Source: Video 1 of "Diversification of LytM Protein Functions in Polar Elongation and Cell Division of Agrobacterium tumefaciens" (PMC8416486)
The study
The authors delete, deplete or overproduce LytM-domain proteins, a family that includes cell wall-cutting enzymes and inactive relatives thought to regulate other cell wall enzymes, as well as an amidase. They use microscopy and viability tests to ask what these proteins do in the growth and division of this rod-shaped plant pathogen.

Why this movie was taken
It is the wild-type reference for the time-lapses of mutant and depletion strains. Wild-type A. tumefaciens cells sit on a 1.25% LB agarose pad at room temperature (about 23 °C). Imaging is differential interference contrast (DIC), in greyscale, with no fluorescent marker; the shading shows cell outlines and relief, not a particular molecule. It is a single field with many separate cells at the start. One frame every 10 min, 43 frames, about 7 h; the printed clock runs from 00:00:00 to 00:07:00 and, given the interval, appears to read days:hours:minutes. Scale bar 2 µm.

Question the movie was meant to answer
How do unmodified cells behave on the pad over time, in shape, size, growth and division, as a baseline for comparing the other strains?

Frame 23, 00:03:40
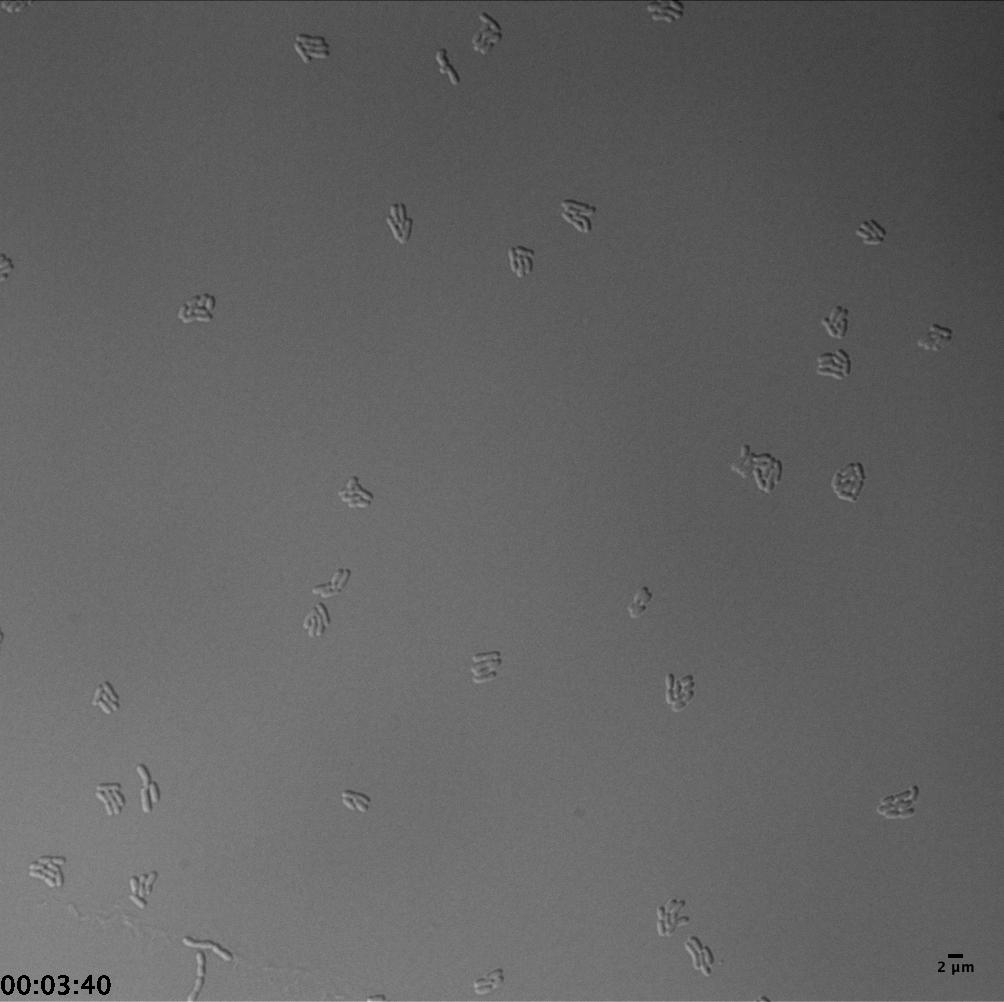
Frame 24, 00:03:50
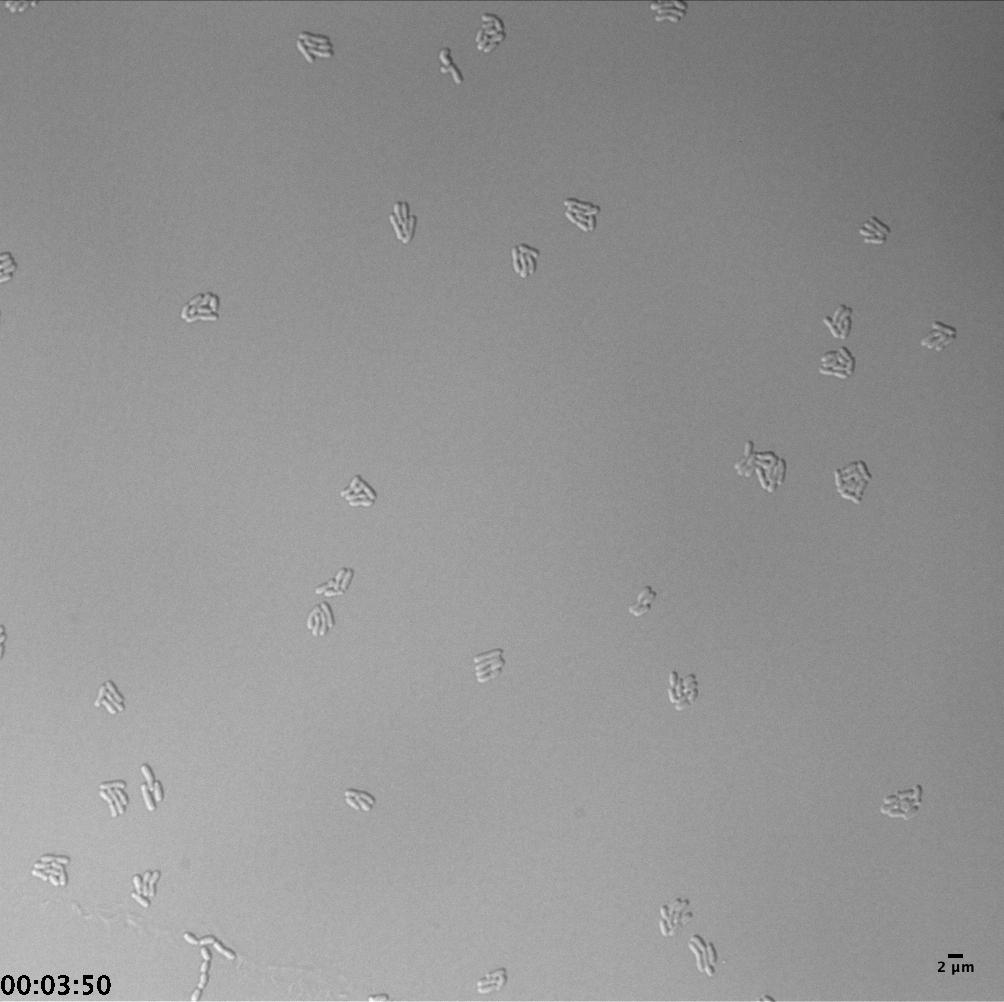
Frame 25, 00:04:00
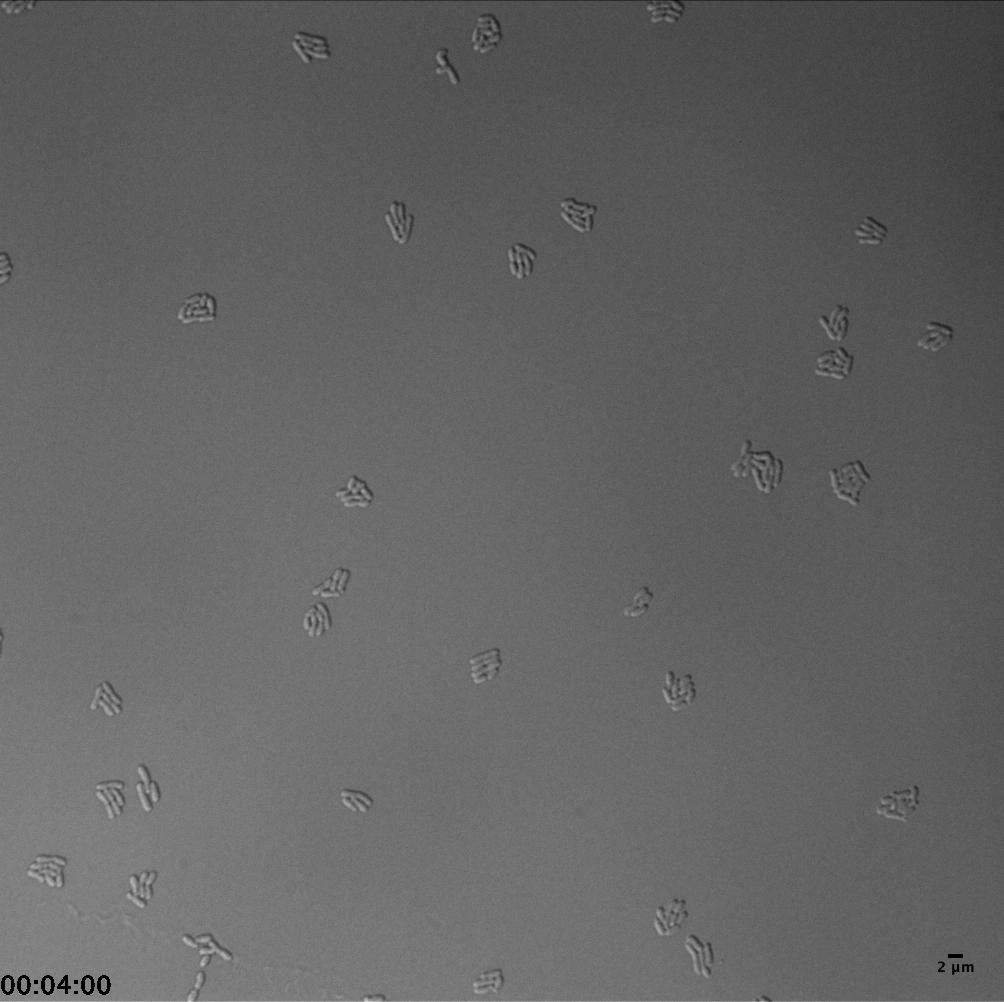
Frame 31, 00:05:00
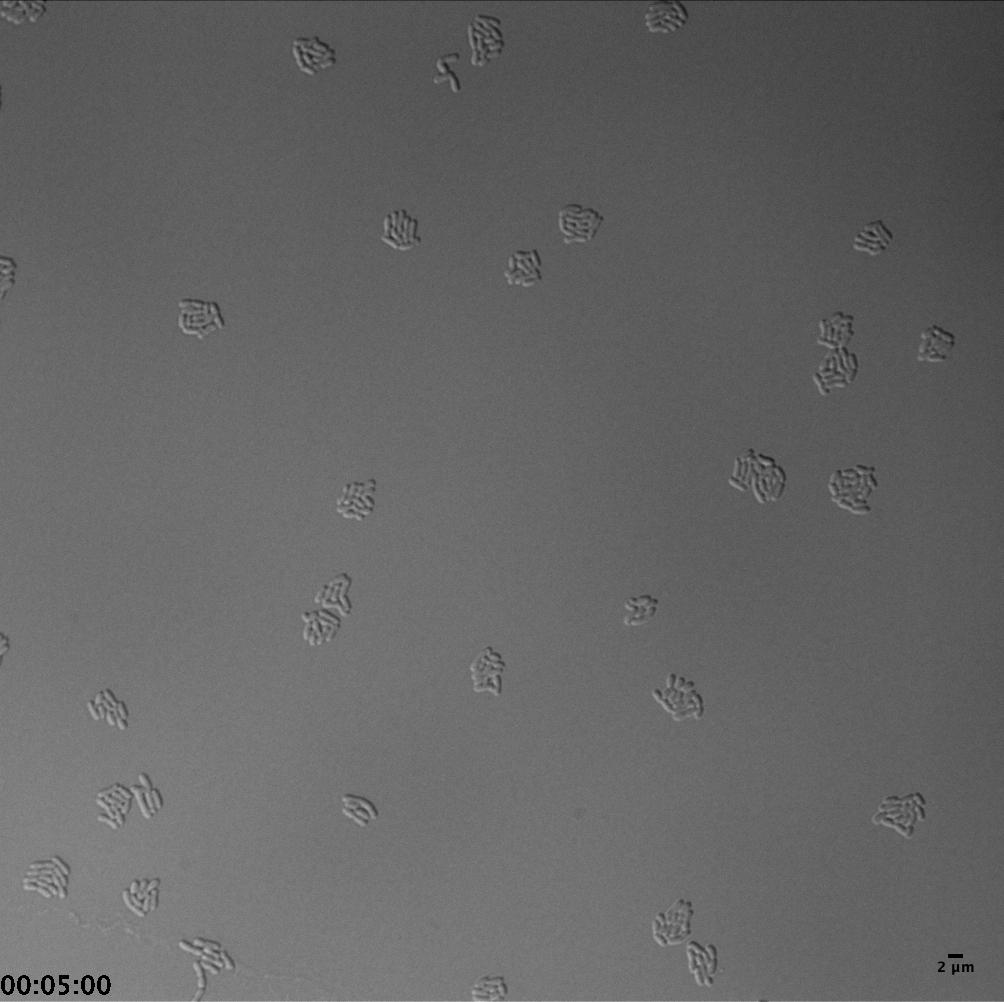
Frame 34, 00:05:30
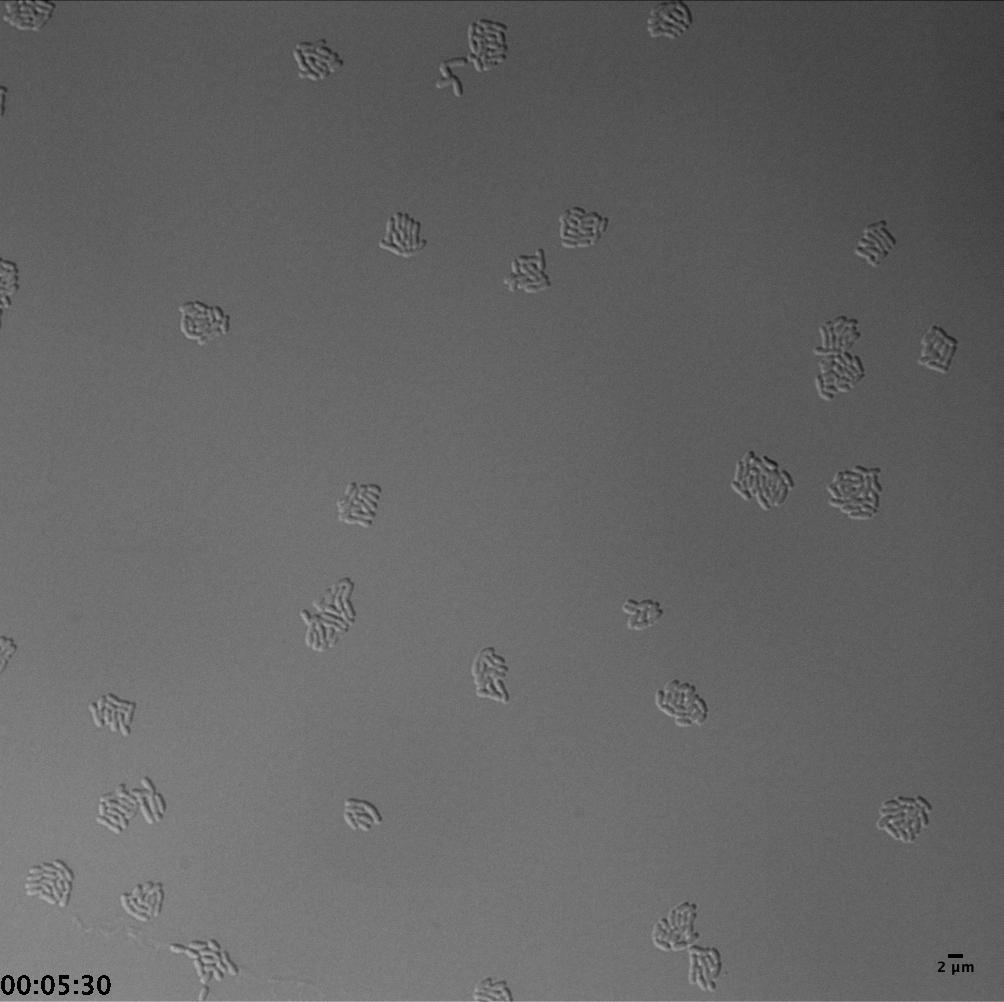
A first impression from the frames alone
An unseparated sister cell empties abruptly in wild type and leaves a ghost. Seen: of two sister rods, one folds into two short daughters by frame 23. The other stays one long, curved piece, elongates as the colony's outer edge, and loses almost all DIC relief between frames 35 and 36. A faint outline remains where it lay, and the cells beside it keep their shape and go on dividing. Established: a turgid Gram-negative cell that bursts loses refractile cytoplasm and can leave its envelope behind. Inference: this is spontaneous lysis. It may be linked to a septum that stalled or was cut incorrectly, or to a wall strained by bending around the siblings. It matters here because wild type is the baseline against which lysis in LytM or amidase mutants would be judged.

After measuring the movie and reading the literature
Two overlong wild-type cells appear to burst
In a movie meant to show normal bacterial growth, two cells, in two of 28 colony positions examined, kept lengthening without visibly dividing and then faded within ten minutes; one clearly left a faint shell while its neighbours kept growing.

What could not be tested comes first: there is no dye, no division marker, no second wild-type movie, and only one frame every 10 min. Cause and frequency are therefore open.

The first reader's event is real. In the small low-centre colony, a founder divides around frame 15, and its lower daughter divides again by frame 23. The upper daughter grows as one rod from about 2.7 um at frame 20 to about 5.5 um at frame 35, bending round its relatives. Between frames 35 and 36 it loses about three quarters of its relief along its whole length, and a pale outline persists to the last frame. Frame 35 has a different exposure, but frame 34 gives the same answer after normalisation, and neighbours are unaffected.

A field scan turned up one more case. At the lower left, an outermost rod grows apparently undivided to about 6 um and is gone at frame 40. Colony area falls from 1585 to 1114 pixels, but that trace also shows a false dip earlier, and the relief trace failed, so this event rests on the pictures and is less certain. The count is 2 rods in 28 colony positions; the sampled survey of the other 26 showed no third clear loss.

Lysis is the favoured reading because, in the delta-amiC movie, whole cells drop from full relief to faint ghosts between frames in the same way in three zoomed events. Similar fading was likely once in delta-envC and not verified in the other three movies opened.

The proposed cause is weaker. Both rods seem to have missed division, and the first emptied along both halves at once, which suggests one compartment; this is inferred from outline. Stalled septum, DNA damage, prophage-type lysis and bending all remain possible. Other long rods in the field survive, so length alone does not predict lysis.

In the passages and figures examined, the source paper does not report this. It scores 128 wild-type cells as essentially all typical (Fig 3G), which speaks against a common event, and has no lysis category. Figures 2-4 and the supplement were checked; Figures 1 and 5-7 were not opened. The nearest opened paper states that loss of FtsZ stops separation and leads to lysis in this species. What remains is two apparent instances in unmodified cells: a modest warning that the wild-type baseline in this movie is not free of lysis.

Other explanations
1) Rod moved off or slid under the colony: against, event 1 leaves an outline to f43 and no displaced rod is seen; event 2 leaves little trace. ~0.02 (event 1), ~0.15 (event 2). 2) Focus or exposure change: against, neighbours unchanged after normalisation, f34 agrees with f35. <0.02. The following are causes of lysis, all untested and not exclusive: 3) stalled or wrongly cut septum: no bulge or leak site seen beforehand; ~0.3. 4) DNA damage with division block, with or without prophage or tailocin lysis: fits elongation then sudden burst in isolated cells; no marker; ~0.25. 5) Bending strain: both rods are arcs on the rim, but any long rod there is bent, so it is confounded with length; ~0.15. 6) Two separated sisters lying unresolved end to end and dying together: ~0.1. 7) Harm from residue near event 2 at the lower left: cannot be excluded; does not apply to event 1.

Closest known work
Nearest opened: PMC5900048 (passages), A. tumefaciens Min study. Its abstract says loss of FtsZ halts separation and cells lyse; typical rods are 1.5-3.5 um; min mutants have more long (>4 um) constricted cells. Same: unfinished division associated with lysis. Different: depletion or mutants. PMC8416486 (source, opened): cites FtsA/FtsW depletion giving asterisk-shaped cells that lyse; these two rods are unbranched. What is left as new is only two apparent instances in unmodified cells. Abstract only, not opened: PMC6102473 (added phage lyses A. tumefaciens within 3 h), PMC10811719 (tailocin with lysis genes in Allorhizobium vitis), PMC5007472 (single-cell death staining in Corynebacterium), PMC10710452 (prophage-linked lysis in Burkholderia). None of the abstracts returned by 6 searches gave a spontaneous lysis rate for wild-type A. tumefaciens; full texts were not checked.

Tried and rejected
First crops missed the colony. First scan failed on an unsupported argument, rerun in a check. Depth values after f35 in a check and fixed-path values in a check were discarded because paths jumped or drifted off the rod; they did not independently support the reading. Flagged fades at (766,482), (874,236), (746,463) and (158,948) were movement or division swings. Colony doubling times and several area traces were too noisy to use. Scan hits in other movies were not used as lysis rates: the RgsM- and DipM-depletion hits zoomed were motion or shape change.

